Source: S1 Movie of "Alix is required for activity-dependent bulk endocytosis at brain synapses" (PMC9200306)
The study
The authors ask whether Alix, a cytosolic adaptor protein, has a role in endocytosis at synapses, using cultured neurons, brain slices and mice.

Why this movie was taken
To follow the distribution of Alix in living neurons before, during and after drug stimulation. Cultured hippocampal neurons (15–17 days in vitro; rat or mouse, not specified for this movie) express two constructs, shown side by side for the same field. Left: mCherry-Alix. Right: synaptophysin-pHluorin (Syp-pH), a presynaptic vesicle reporter that becomes fluorescent upon exocytosis. The display looks like a blue intensity colour scale (not explained in the paper). White arrowheads mark the same positions in both panels; the related figure uses them for presynaptic boutons. Spinning disk confocal, 37°C. Protocol: about 2 min in basal medium, then bicuculline plus 4-aminopyridine (Bic/4AP, which increases bursts of action potentials) until about 7 min, then washing for 5 min. Printed clock (min:s) 00:00 to 12:00; 37 frames, so about 20 s apart. Scale bar 5 µm.

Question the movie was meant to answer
Does the distribution of mCherry-Alix in neuronal processes change with Bic/4AP or washing, and if so when, where, and how does it relate to the Syp-pH signal?

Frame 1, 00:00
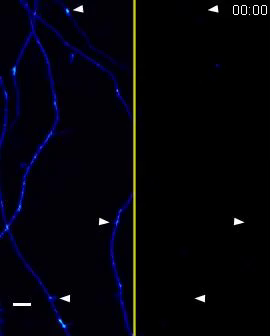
These neurons are at rest, with Alix spread through the cytosol of their processes and little vesicle protein exposed at the surface. The long, thin processes are probably axons, in which presynaptic boutons hold synaptic vesicles. When an action potential opens calcium channels, vesicles fuse and release transmitter, and their membrane must then be retrieved by endocytosis. Syp-pH reports this cycle: its pHluorin faces the acidic vesicle lumen, where protons quench it, and it brightens when fusion exposes it to neutral medium. Alix is a soluble adaptor known from other work to bind ESCRT proteins, endophilins and the calcium sensor ALG-2, so a calcium rise could plausibly recruit it to membrane.

Bic/4AP will block GABA-A inhibition and potassium channels, driving bursts of firing; washing then tests whether any response reverses.

For now, mCherry-Alix fills the shafts almost continuously, with a few brighter spots, some at or near the marked boutons. These may be thicker varicosities holding more cytosol, or Alix already on organelles; one frame without a volume marker cannot separate these. Syp-pH is almost dark, even at the arrowheads, as expected if most of it sits in acidic vesicles and resting exocytosis is low.

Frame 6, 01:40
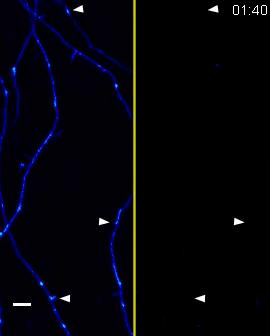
The neurons are still in basal medium, and Alix shows no general redistribution. Most of it stays diffuse along the shafts, and Syp-pH remains nearly dark at the marked boutons, so little vesicle protein is accumulating at the surface.

The resting pattern is not frozen, though. Several brighter Alix spots hold their place, as expected of varicosities or anchored organelles. Along the process carrying the lowest marked bouton, however, a bright spot beyond the bouton fades while another becomes prominent on its other side by about 00:40 and then stays. This could be one Alix-bearing organelle moving roughly 10 µm at about 0.5 µm/s, a speed compatible with motor transport, but 20 s sampling cannot exclude separate spots changing brightness.

Short side protrusions also shift slightly, probably through actin remodelling or focus. They could be axonal filopodia or dendritic protrusions, so axonal identity remains uncertain for some processes. Any drug-induced recruitment must exceed this local turnover.

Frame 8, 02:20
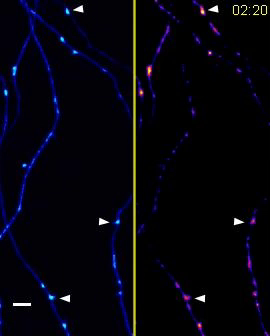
The neurons have begun strong activity-driven exocytosis, and Alix is gathering at many of the same boutons. Both responses appear between 02:00 and 02:20, so they follow Bic/4AP closely, but 20 s sampling cannot order them.

Syp-pH lights up as beads along nearly every process, showing vesicle protein reaching the surface faster than endocytosis and reacidification can hide it. These beads also make axonal identity much more secure for the processes doubted earlier.

Alix brightens at all three marked boutons and at several unmarked Syp-pH sites, while some neighbouring shaft dims. This suggests that cytosolic Alix is being captured locally; pre-existing varicosity volume alone would not explain the sudden rise, although swelling or focus could contribute. Calcium entry probably drives it, perhaps through ALG-2 binding Alix at membrane. The response is uneven: the central axon has weak Syp-pH beads and little new Alix. Whether Alix assists retrieval is not shown here.

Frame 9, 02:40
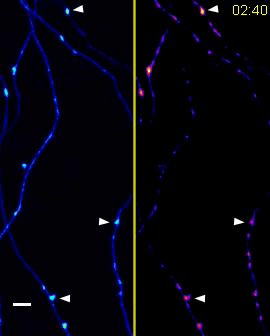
The larger boutons are holding their Alix, and most are still gaining it, while the vesicle cycle there seems to be nearing a balance. Alix rises by about a fifth at the lowest marked bouton, which also broadens, at the marked bouton on the right-hand axon and at the unmarked one farthest along the lower axon. Syp-pH does not rise with it: it is nearly steady at the two marked boutons and dimmer at the farthest one, and it falls by about a fifth at the many smaller sites along the axons. Retrieval and reacidification are probably catching up with fusion, first at the small sites, though bursty firing or focus could also lower the signal. Alix therefore does not simply track the amount of vesicle protein exposed at that moment; sustained calcium or slow unbinding could keep it in place.

Elsewhere Alix is less stable. An elongated patch on the right-hand axon fades and shortens, while the central axon gains a compact spot near its lower bend, where Syp-pH also strengthens. Local capture or short-range movement could explain that spot.

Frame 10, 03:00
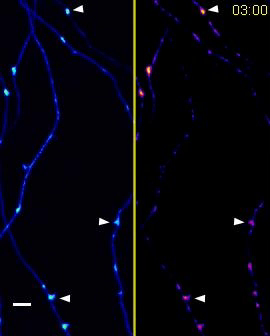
The larger boutons are keeping the Alix they gained, while the smaller sites along the axons are being reshuffled. All three marked boutons and the unmarked one farthest along the lower axon stay Alix-rich without a further general rise, and their Syp-pH signal also persists. Under continued Bic/4AP, recruitment there is probably approaching a plateau, with binding and release of Alix nearly balanced.

On the right-hand axon, two Syp-pH beads below the marked bouton disappear while the next one strengthens, and Alix brightens at that same place. Vesicle packets exchanging between neighbouring sites, or local shifts in fusion and retrieval, could each explain this. The Alix spot near the central axon's lower bend also strengthens and now lies closer to its Syp-pH patch, supporting capture at a presynaptic site.

The match is imperfect: a new Alix spot on the upper axon has no clear Syp-pH partner, so it may be a moving organelle. The central axon's side spot dims, too.

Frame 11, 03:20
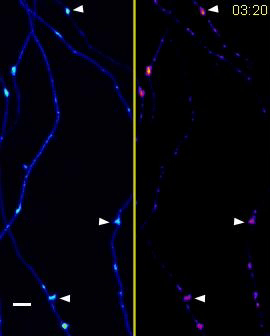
The boutons are holding their Alix while exposed vesicle protein slips back at several sites, so the two signals are separating further under continued Bic/4AP. Syp-pH dims at the upper marked bouton, slightly at the large unmarked bouton at upper left and along the axon flanking it. At the lowest marked bouton it becomes less concentrated without a clear overall loss, and at the right-hand marked bouton it even rises a little, so the decline is not uniform. Retrieval and reacidification are probably gaining on fusion at some sites, though weaker bursting or focus could contribute. Alix shows no matching loss, and at the unmarked bouton farthest along the lower axon it becomes slightly brighter and more compact. Sustained calcium, or slow release from membrane, could retain it.

On the upper axon, an Alix patch and its overlapping Syp-pH patch both shift about 2 µm in the same direction. They may be a shared, mobile presynaptic cluster, although the whole axon could have shifted slightly. Farther along, an Alix spot now has a Syp-pH partner, which weakens the earlier idea that Alix on this axon marked a non-synaptic organelle. A fresh Alix spot between them still lacks a clear match.

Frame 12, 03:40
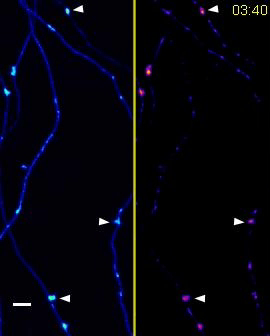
The main boutons are keeping their Alix under continued Bic/4AP, while smaller Alix clusters move between sites. On the upper axon, three Alix spots appear to shift about 2.5-4 µm the same way; two have Syp-pH partners that shift with them, while Syp-pH beads between stay put. That argues against the earlier idea of whole-axon drift and favours mobile clusters, probably motor-driven at about 0.1-0.2 µm/s, though 20 s sampling leaves identity uncertain.

Beside the lowest marked bouton, a small site loses both signals as the bouton becomes more compact and brighter in both, so material may have merged into it. On the right-hand axon, Alix now lies about 2.5 µm beyond a Syp-pH bead that stayed in place; local release and recapture, or movement, could explain this. At the farthest bouton along the lower axon, Alix holds the gain it reached at 03:20 while its overall Syp-pH signal eases, another case of the adaptor outstaying exposed vesicle protein.

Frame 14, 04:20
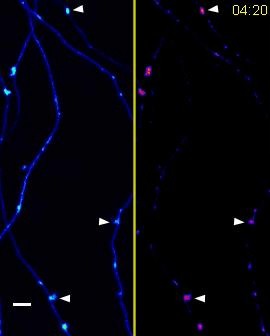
The boutons are re-hiding vesicle protein faster than they are losing Alix. At the two large unmarked boutons on the left, Syp-pH drops while Alix holds, and at the farthest bouton along the lower axon Alix edges up as Syp-pH eases. Retrieval and reacidification are probably outpacing fusion under continued Bic/4AP, although weaker bursting or bleaching could contribute.

Alix retention is not uniform. At the lowest marked bouton, Alix and Syp-pH peak together at 04:00 and fall by 04:20, just as an Alix spot appears about 5 µm along the axon beside a Syp-pH patch. The bouton's Alix loss is close to what the new spot gains. A packet carrying both may therefore have left the bouton at roughly 0.25 µm/s, but faint Syp-pH was possibly already there, so Alix may instead have been captured locally.

On the right-hand axon, the Alix spot that had separated from its Syp-pH bead is back over it. The separation was therefore transient, which fits short back-and-forth movement or release and recapture at a stable presynaptic site.

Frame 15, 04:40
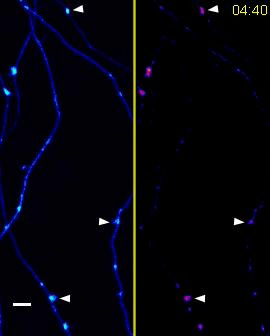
The larger boutons are keeping their Alix while most of them, and many small sites along the axons, lose exposed vesicle protein under continued Bic/4AP. Syp-pH drops by about a quarter at the lowest and right-hand marked boutons and at the farthest bouton on the lower axon, its peak also dims at the upper marked bouton, and beads fade along much of the upper and central axons. The upper large bouton on the left holds its signal. Retrieval and reacidification probably still outpace fusion at most sites, though weaker bursting, bleaching or focus could contribute.

The lowest marked bouton becomes more compact and recovers a little Alix, but not the amount it held at 04:00, which fits a packet still lying outside it. A faint spot with Syp-pH appears just beyond the bouton, while the paired spot on its other side has edged about 0.5-1 µm back toward it. That favours a small mobile or oscillating presynaptic cluster over a packet steadily leaving.

Where the central and lower axons cross, Alix concentrates as a Syp-pH patch appears to shift about 1.5 µm to the same place, suggesting local capture or a shared moving cluster.

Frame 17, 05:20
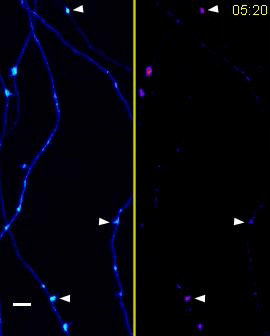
The boutons are still holding most of their Alix under continued Bic/4AP, while several hide more of their vesicle protein. Syp-pH falls by a fifth or more at all three marked boutons, and Alix by no more than about a tenth. The two large boutons on the left end the interval with Syp-pH about where it was, so uniform bleaching alone does not explain the dimming. Retrieval probably outpaces fusion to different degrees at each bouton, though local firing or focus could contribute. Where the central and lower axons cross, Alix holds as Syp-pH fades slightly.

On the upper axon, one Alix spot travels about 2.5 µm over 40 s. A Syp-pH bead lies with it at 05:00, but by 05:20 the nearest bead is about 3 µm behind, at a place that has held a bead for most of the stimulation. That bead is probably a stationary site, so it says little about the moving cluster; the cluster's own vesicle protein may have been retrieved and quenched, or may never have been shared. The neighbouring Alix spot, which moves about 1 µm, still has a Syp-pH partner.

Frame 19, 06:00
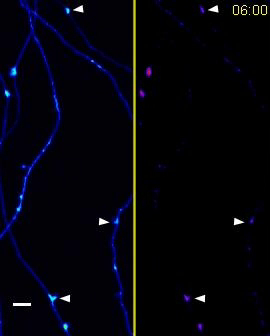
The boutons are still retaining Alix under Bic/4AP, and the lowest marked one seems to have taken a neighbouring presynaptic cluster back. The flanking cluster's Syp-pH signal moves about 2 µm toward the bouton by 05:40. By 06:00 the separate spot is gone from both signals, and the bouton is broader and forked in both; it has gained about as much Alix as the flanking site lost. This supports the mobile cluster proposed at 04:40, probably transported or exchanged between sites, rather than Alix leaving steadily.

Not every site holds its Alix. Where the central and lower axons cross, both signals persist at 05:40 and are lost by 06:00, so the cluster there dispersed, moved away or changed focus. On the upper axon, the two Alix spots appear to shift several micrometres away from their 05:20 positions, toward the axon crossing near the upper left. One now overlaps a Syp-pH bead, but the other only lies near one, so their pairing remains uncertain.

At the upper marked bouton Syp-pH dims a little further, and at the upper large left-hand bouton it drops by about a fifth, both with little Alix loss, consistent with continued retrieval.

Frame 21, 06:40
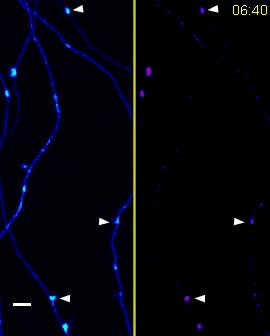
The larger boutons have settled into a steady phase of Bic/4AP stimulation, keeping both Alix and a reduced amount of exposed vesicle protein. Syp-pH at the large left-hand and marked boutons changes little after 06:00, so fusion and retrieval are probably close to balance there. Alix rises at the farthest bouton on the lower axon without a Syp-pH gain. The lowest marked bouton becomes more compact in both signals as its Alix falls by about a sixth, so part of the returned cluster was probably absorbed and part released.

On the upper axon, both Alix spots travel about 4.5-5.5 µm in 20 s toward the crossing, roughly 0.25 µm/s and probably motor-driven. Syp-pH beads sit close to both at 06:20. By 06:40 only one Alix spot is distinct, touching the end of a Syp-pH streak; the spots may have merged, or one faded. This strengthens the shared mobile cluster idea, although identities remain uncertain at this sampling. On the central axon, an Alix spot creeps about 2 µm up from the lower bend over the same 40 s, much more slowly, as if repeatedly captured.

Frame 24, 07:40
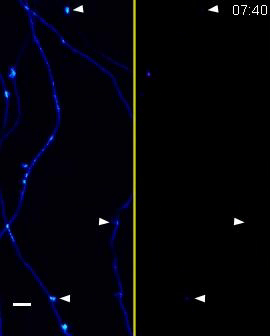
The boutons have stopped exposing vesicle protein as the wash takes hold, yet most still keep their Alix. Exocytosis persists until 07:20, when Syp-pH has even risen a little at several boutons and small sites. By 07:40 the signal is almost gone everywhere except for a weaker remnant at the upper large left-hand bouton. Bursting has probably ceased, letting retrieval and reacidification clear the surface within about 20 s, although fluid exchange could alter pH or focus.

Alix remains concentrated at the upper and lowest marked boutons and the large unmarked ones, so its retention does not require ongoing exocytosis; slow unbinding or residual calcium could explain it. It falls at the right-hand marked bouton, but several axons dim together at 07:40, so focus probably contributes.

Transport continues through the change of medium. On the upper axon two Alix spots are distinct again, and the leading one runs about 8 µm toward the crossing between 07:00 and 07:40, at roughly 0.2 µm/s. A cluster also seems to leave the lowest marked bouton: Syp-pH appears about 5 µm away at 07:00, and both markers about 9 µm away at 07:20. Alix at the axon crossing by 07:40 may be the same cluster, which would need about 0.6 µm/s, close to the speed reported for recycling vesicles in other axons (PMC7578807).

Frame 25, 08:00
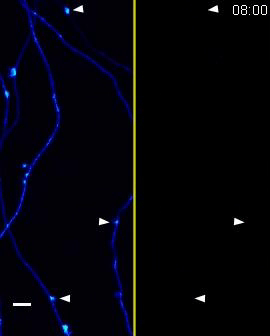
The boutons have now hidden essentially all detectable vesicle protein, but Alix leaves them much more slowly and unevenly. The last Syp-pH remnant, at the upper large left-hand bouton, disappears by 08:00, as expected if bursting has stopped and retrieval and reacidification have finished there. That bouton still holds Alix, as do its lower neighbour, the upper marked bouton and the farthest one on the lower axon. Residual calcium or slow unbinding could retain it.

The lowest marked bouton continues to lose Alix, a decline that was already under way by 06:40, before the wash, so it does not simply follow the end of firing. Its paired spots become smaller and dimmer. The two compact Alix spots beside the central axon's side protrusion stay in place, so Alix there outlasts exocytosis too. At the axon crossing, the bright spot weakens and the short Alix streak below it vanishes, so that cluster moved on, dispersed or left focus. With Syp-pH dark, vesicle cargo can no longer be followed.

The right-hand marked bouton brightens along with its shaft, supporting focus as a contributor to its dip at 07:40.

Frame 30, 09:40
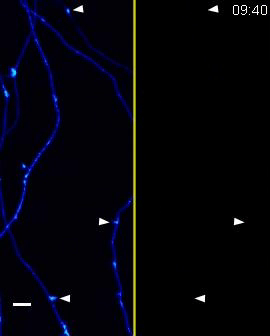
Some boutons are now releasing Alix minutes after detectable exocytosis has stopped, each at its own pace. Syp-pH stays dark throughout, so renewed vesicle fusion is unlikely to drive the changes. The farthest bouton on the lower axon holds and even slightly gains Alix until 08:40, then dims and breaks into an elongated string of spots by 09:40. The upper marked bouton declines gradually to about its resting Alix signal by 09:20-09:40 while its axon shaft becomes more visible, consistent with bound Alix returning to the cytosol, although focus could contribute. Once calcium has fallen, slow unbinding or disassembly of Alix complexes on membrane probably sets this pace.

Reversal is incomplete. The upper large left-hand bouton remains Alix-rich, while its lower neighbour becomes more elongated and patchy without losing signal. The lowest marked bouton reaches about its resting level by 08:40, then recovers and broadens. Residual local calcium or exchange with mobile Alix clusters could explain the rebound.

On the upper axon, Alix spots approach the crossing until about 08:40 and no new ones follow, so mobile Alix is becoming scarcer there.

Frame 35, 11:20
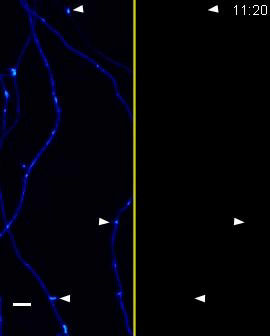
Alix is still leaving most boutons late in the wash, and only the large left-hand ones keep a clear excess. The lowest marked bouton stays broad until 10:00, then narrows to a thin, dimmer patch by 10:40 that persists, so its earlier rebound was temporary. Both large left-hand boutons lose about a fifth of their Alix, and the two compact spots by the central axon's side protrusion and sites along the right-hand axon also fade, consistent with slow unbinding or membrane-complex disassembly after calcium falls. Shafts dim on some axons too, so focus or bleaching contributes. Syp-pH remains dark, giving no sign of renewed exocytosis.

At the farthest bouton on the lower axon, the string of Alix spots gathers into a compact patch by 10:20, but its total signal keeps falling and is near its resting level by 11:20. The fragmentation was therefore part of a slow loss, in an axon whose shaft does not dim.

Some clusters may still be mobile: a central-axon spot appears to shift about 1.7 µm between 11:00 and 11:20, probably by transport.

The upper marked bouton's shaft has dimmed again, so its earlier brightening was probably focus, weakening my inference that it showed Alix returning to cytosol.

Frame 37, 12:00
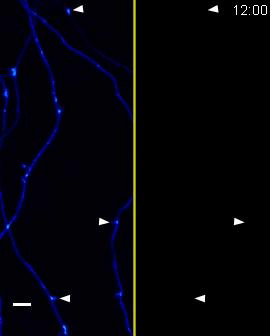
The boutons end the wash with their stimulated Alix largely dispersed, and Syp-pH still dark, so the little that remains is not held by detectable ongoing exocytosis. All three marked boutons and the farthest one on the lower axon are back at about their resting Alix signal or slightly below it. The spots still visible there are thus probably the varicosities seen at rest. The lowest marked bouton shrinks from a short bar to a small spot. Both large left-hand boutons keep a modest excess, roughly 20-40% above rest, although their peak brightness is also near resting. Slow unbinding, residual calcium or a broader bouton could explain this. Dimming of several shafts by focus or bleaching exaggerates the return at some sites, but not on the lower axon, where the shaft is unchanged.

On the central axon, an Alix spot below the bend moves about 1.2 µm toward it by 11:40. By 12:00 it is gone, and a weakly labelled site about 5 µm farther along has become bright. This probably was a motor-driven cluster captured there at about 0.25 µm/s, though independent exchange is possible.

Overall, Alix gathers quickly at the larger boutons with Bic/4AP, outlasts the Syp-pH signal, and leaves over minutes, at different rates between sites.

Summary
At rest, Alix is mostly cytosolic along these axons, with some brighter spots, and Syp-pH is nearly dark because most vesicle protein sits in acidic vesicles (00:00-02:00). Bic/4AP drives bursting. By 02:20 Syp-pH lights up at boutons as fusion outruns retrieval and reacidification. Alix gathers mainly at the larger boutons, probably through calcium-dependent membrane binding; with purified proteins, calcium-bound ALG-2 recruits ALIX to membrane (PMC9436306). Across six large boutons, Alix reaches about 1.8 times rest at 03:00 and is still about 1.5 times at 07:20, while shaft without Syp-pH dims slightly. Syp-pH falls unevenly: small sites keep about a tenth of their 02:20 signal by 06:00, the large boutons nearly two thirds. Smaller clusters shift along the axons, sometimes carrying both signals.

After washing begins, Syp-pH persists until 07:20, is almost gone by 07:40 and is dark by 08:00. Alix declines over minutes, at different rates between sites. By 12:00 the marked and farthest lower-axon boutons are at about their resting signal, already bright at the farthest one; the two large left-hand boutons seem to keep some excess.

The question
Yes. Alix changes from a mainly diffuse distribution to local accumulation at boutons between 02:00 and 02:20, and the change largely reverses during washing. Frames 00:00, 03:00 and 04:40 show recruitment at the marked and several unmarked Syp-pH sites; 07:40 and 08:40 show Alix outlasting Syp-pH; 12:00 shows near-complete return at most boutons. The two signals share onset within 20 s and their strongest sites, but not amplitude or decay: most small Syp-pH sites gain little lasting Alix.

The movie answers when and where clearly for this field, but the relationship only partly. It cannot order the two onsets, separate binding from swelling or focus without a volume marker, or show that Alix acts in endocytosis. In the companion endophilin movie, under the same protocol, Syp-pH keeps nearly 90% of its first stimulated level at boutons throughout the drug, so the decline here is not an inevitable effect of the drug; weaker firing, faster retrieval and different bleaching remain possible. Endophilin sits at boutons before stimulation and gains only modestly, unlike the mostly diffuse Alix.

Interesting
1. Alix outlasts exposed vesicle protein, and at the farthest lower-axon bouton it even peaks at 08:40, after Syp-pH is dark. It could remain on endocytic membrane, or unbind slowly after calcium falls. I am confident of the mismatch but not its cause. Imaging Alix with a calcium sensor and a volume marker, adding FRAP and an ALG-2-binding mutant, would test this.

2. Some Alix clusters appear mobile, mostly at about 0.1-0.25 µm/s on the upper axon (03:40 to 08:40, largely toward the axon crossing), sometimes with Syp-pH, and one apparently leaves the lowest marked bouton by 04:20 and rejoins it by 06:00. They may be vesicle packets exchanged between boutons; in other hippocampal axons, recycling vesicles move between sites on actin rather than microtubules (PMC7578807). I am fairly sure of movement, less so of identities. Imaging every second with a pH-insensitive vesicle marker, disrupting actin and microtubules separately, would test it.

3. Sites respond unequally. The central axon has weak Syp-pH and gains Alix only at a few compact spots, while the larger boutons respond strongly. Yet the lowest marked bouton gains proportionally more Alix than the upper large one, about 2.4 times rest, with less Syp-pH, so release alone does not set recruitment. Local calcium or available binding partners could. I am fairly sure of the difference, but expression or focus could explain part. Measuring calcium and the total Syp-pH pool with ammonium chloride at each bouton would test it.

